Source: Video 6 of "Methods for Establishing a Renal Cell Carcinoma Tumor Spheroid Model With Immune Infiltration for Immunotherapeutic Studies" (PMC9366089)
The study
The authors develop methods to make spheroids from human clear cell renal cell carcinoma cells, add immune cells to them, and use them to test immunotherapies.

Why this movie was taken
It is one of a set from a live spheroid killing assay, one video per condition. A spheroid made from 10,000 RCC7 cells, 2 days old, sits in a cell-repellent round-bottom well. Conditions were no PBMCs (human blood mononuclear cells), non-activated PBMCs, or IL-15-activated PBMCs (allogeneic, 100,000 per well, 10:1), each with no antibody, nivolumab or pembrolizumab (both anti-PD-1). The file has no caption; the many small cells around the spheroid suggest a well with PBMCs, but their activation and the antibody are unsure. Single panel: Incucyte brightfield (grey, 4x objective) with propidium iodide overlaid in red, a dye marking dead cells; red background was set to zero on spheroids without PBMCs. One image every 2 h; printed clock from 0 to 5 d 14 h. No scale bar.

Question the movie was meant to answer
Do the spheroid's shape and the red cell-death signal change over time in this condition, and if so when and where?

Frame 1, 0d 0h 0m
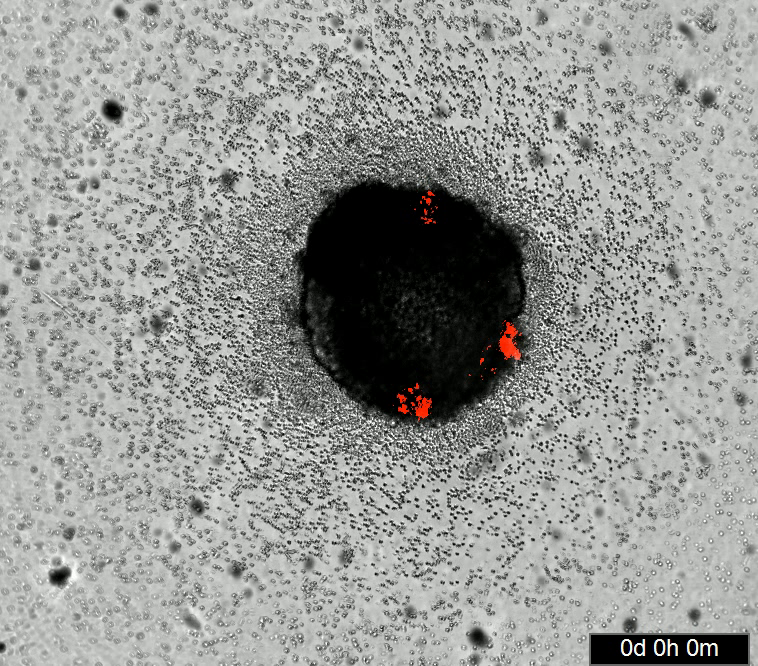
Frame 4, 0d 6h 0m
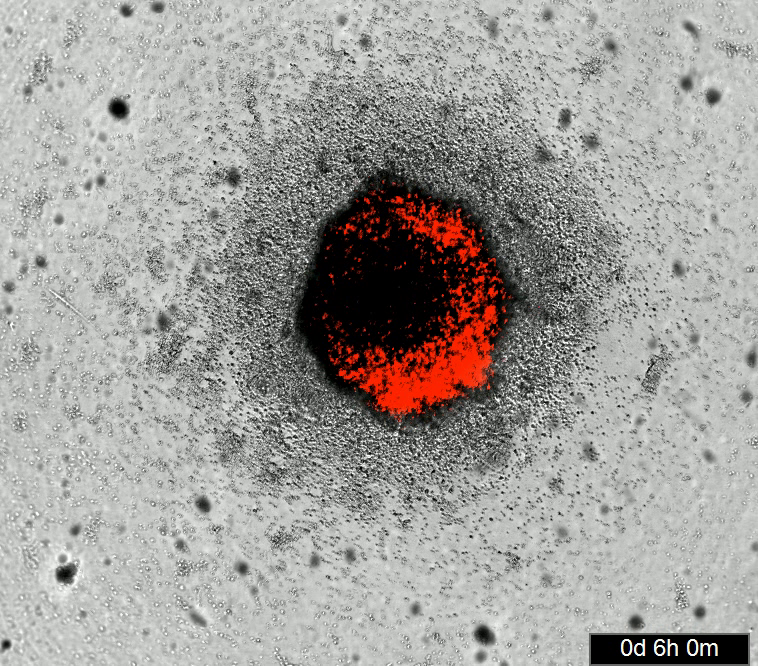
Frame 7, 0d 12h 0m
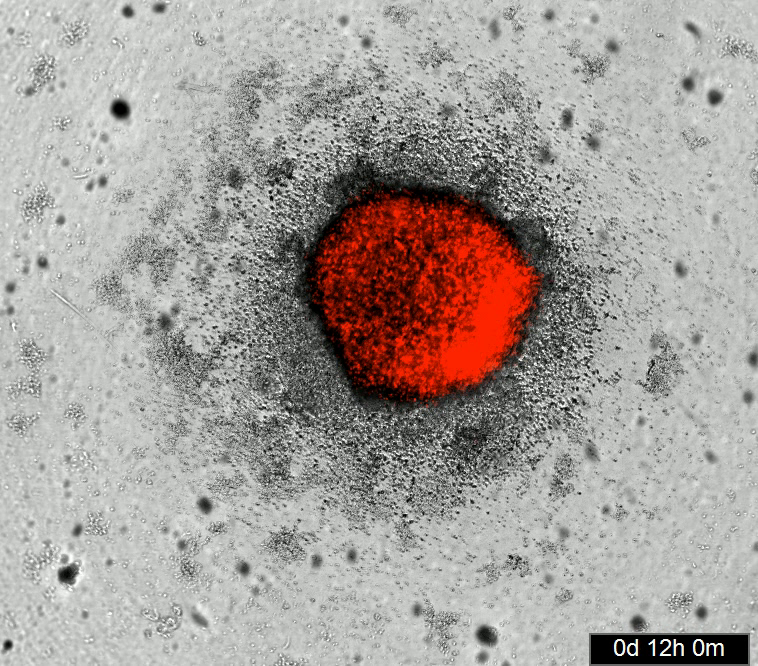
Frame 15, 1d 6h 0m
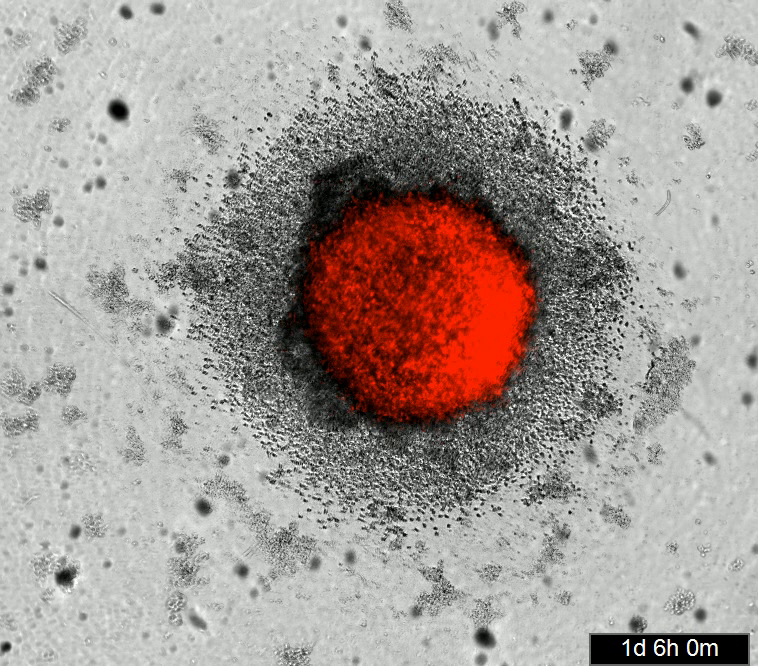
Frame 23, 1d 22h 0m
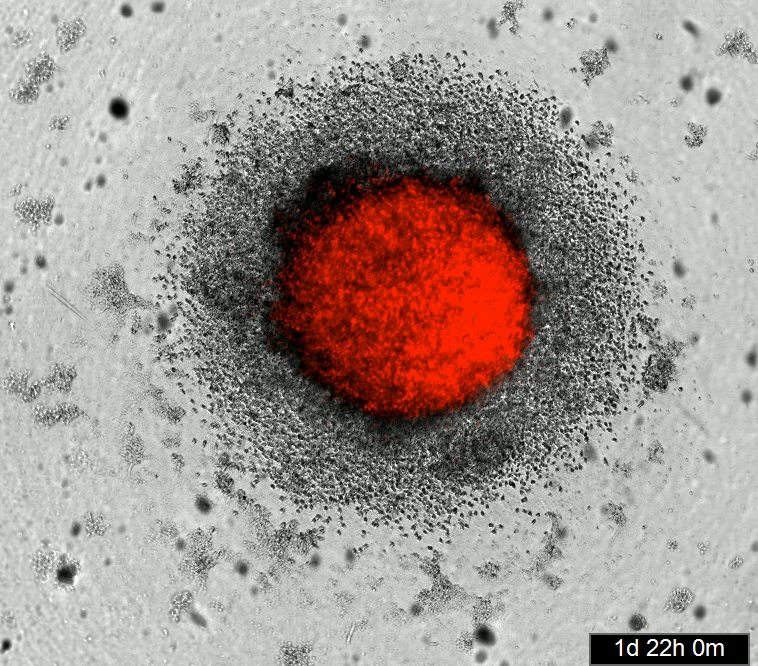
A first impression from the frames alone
Death spreads as a one-sided front from pre-existing patches, although PBMCs surround the tumour. Seen: three edge patches at 0 h. At 2 h, isolated marked spots also lie around much of the rim, but by 6 h the marked area is a crescent joining the original patches, and the opposite interior is last to fill by 10–12 h. PBMCs surround the whole margin. Inference: killing may be locally self-reinforcing, by effectors recruited to damaged tissue, by released death signals or cytokines acting on neighbours, or by loss of a barrier that lets effectors enter. The isolated rim spots may be a second, independent mode of killing. A tilt of the spheroid or uneven PBMC packing could also give one-sidedness. The notes report the same pattern from an initial patch in Video 3.

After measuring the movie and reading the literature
Tumour-ball death signal sweeps from one side
In all three fast-killing wells examined, the dead-cell dye appears first in a few patches on one side of a kidney-tumour ball and covers most of it within about ten hours, but tests do not show that death spreads from those patches rather than the sides simply reddening at different times.

First, the test that matters most did not support the first reader's inference. If death spread from the time-zero patches, their true positions should predict when each region turns red better than the same patches rotated around the spheroid. With a flexible smooth field allowed, they do not in any of three movies (rank p 0.06, 0.33, 0.11; the test cannot go below 0.06). An earlier version with a simpler field and red-based alignment favoured patches in two of three, but in Video 6 that vanished with outline-only alignment (p 0.44).

The observation itself holds. In Video 6 red starts as three rim patches, joins into a crescent by 4-6 h, and reaches the centre and far side at 8-10 h. The patches turn with the spheroid outline in 12 of 12 early steps over three movies, so the asymmetry belongs to the tissue, not the lamp. New red arises mostly beside old red in three of three movies under either alignment, although 12-28% of new area in Video 6 is detached. Without rotation correction the first-step effect is lost in two of three.

The sweep was seen in 3 of 3 fast-killing wells. The one slow-killing well, Video 5, had no starting patch but was still one-sided. Two of two wells without PBMCs showed no red, but the correction was chosen to ensure this.

A smooth field without contagion explains 76-90% of local onset time. My preferred reading, about 65%, is that the sides differ beforehand in immune contact, vulnerability or dye visibility. Which one is untested; PBMC density could not be resolved. Because a flexible field can absorb real seeding, self-reinforcing killing remains possible, about 17%. A threshold or dye-penetration effect also remains possible: PI enters living cells over time and low red is subtracted, and my threshold fits are poorer but not well converged. 'Pre-existing' should be dropped, because time zero follows PBMC addition and the red was not assigned to tumour or immune cells.

The source paper shows a patch and crescent in Fig. 6A without comment in the passages read and plots only whole-spheroid means; Fig. 4 and the supplements add no positions. Immune killing of spheroids in this format is published (PMC6417026), as is edge-first PI death (PMC12520373). What remains is the one-sided order, in three wells. Tracked effectors at minute intervals with a local wound would decide.

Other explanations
1. Locally self-reinforcing killing, about 17%. For: steep distance dependence in 3/3 movies; red-map registration with tilt-plus-depth gives true patches 0.838 vs rotated maximum 0.836 (Video 6) and 0.806 vs 0.772 (Video 3). Against: Video 9 fails (0.740 vs 0.757); with outline-only registration Video 6 fails (0.803 vs 0.859, p 0.44) and Video 3 is 0.06; with a flexible field 0/3 pass; 12-28% of new red area detached. Needed and impossible here: tracked effectors, minute-scale frames, local wound, blockade.
2. PI penetration or display threshold turning a general rise into an apparent front, about 12%. For: green-into-red subtraction at 60%, and the supplement says PI enters living cells over time. Against: a thresholded common rise fits less well (0.90-0.93 free fit; 0.79-0.89 over six fixed thresholds) than local delays (0.975-0.980). But the delay model has more parameters and most threshold fits stopped on the step-size criterion, R2 still rising with threshold, so this is weakened, not excluded.
3. Fixed optical or illumination asymmetry, under 5% alone. For: Videos 5, 6, 9 favour lower right. Against: pattern turns with outline in 3/3; Video 3 is at the top.
4. Uneven PBMC packing: unresolved, no circular-shift p below 0.06 with an indirect brightness/texture proxy. It could be the cause within the best explanation.
5. Spheroid thickness alone: not consistent, sign reverses (r -0.86 Video 3; 0.69, 0.59 Videos 6, 9; none significant).

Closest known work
PMC6417026 (opened, find passages): allogeneic PBMC-derived T/NK cells with IL-15 on colon spheroids, Incucyte caspase-3/7 movies; same design and rapid destruction. Passages read give global activation, not spatial order; movies not seen.
PMC12520373 (opened, find passages): PI time-lapse of NK cells on spheroids; death starts at the edge in one line and in the middle in another. Nearest spatial result. Left here: one-sidedness from a few rim patches, seen in 3/3 fast-killing wells.
PMC7669268 (opened, find passages): T cells swarm to tumouroids by CCL3/CCL4 positive feedback; a candidate mechanism, not a death front.
PMC4422268 (opened, find passages): NK cells mostly in peripheral cones; few infiltrate.
Abstracts only: PMC11639682, ferroptotic trigger waves at about 5.5 um/min, roughly 8 times faster; PMC8410835, additive sublethal T-cell hits.

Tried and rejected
Patch-seeding beyond a smooth gradient: not supported, 0/3. It had looked positive in Videos 6 and 3 with red-map registration and a simple field. That registration maximises red overlap and can favour seeding; Video 6 lost the effect with outline-only rotation.
No registration: the 0-2 h proximity effect vanishes in Videos 6 and 9 (0.20 near vs 0.20 mid; 0.18 vs 0.21) but stays in Video 3, so the claim depends on rotation correction. Outline and red-map rotations disagree in several steps after 8 h.
Early vs plateau intensity: correlation only 0.32-0.51. Outline protrusion at patches: p 0.39, 0.06, 0.17. Per-frame auto-scaling: no clear sign, but red is saturated at the bright end. Treating thresholded common rise as refuted: withdrawn, fits not well converged.

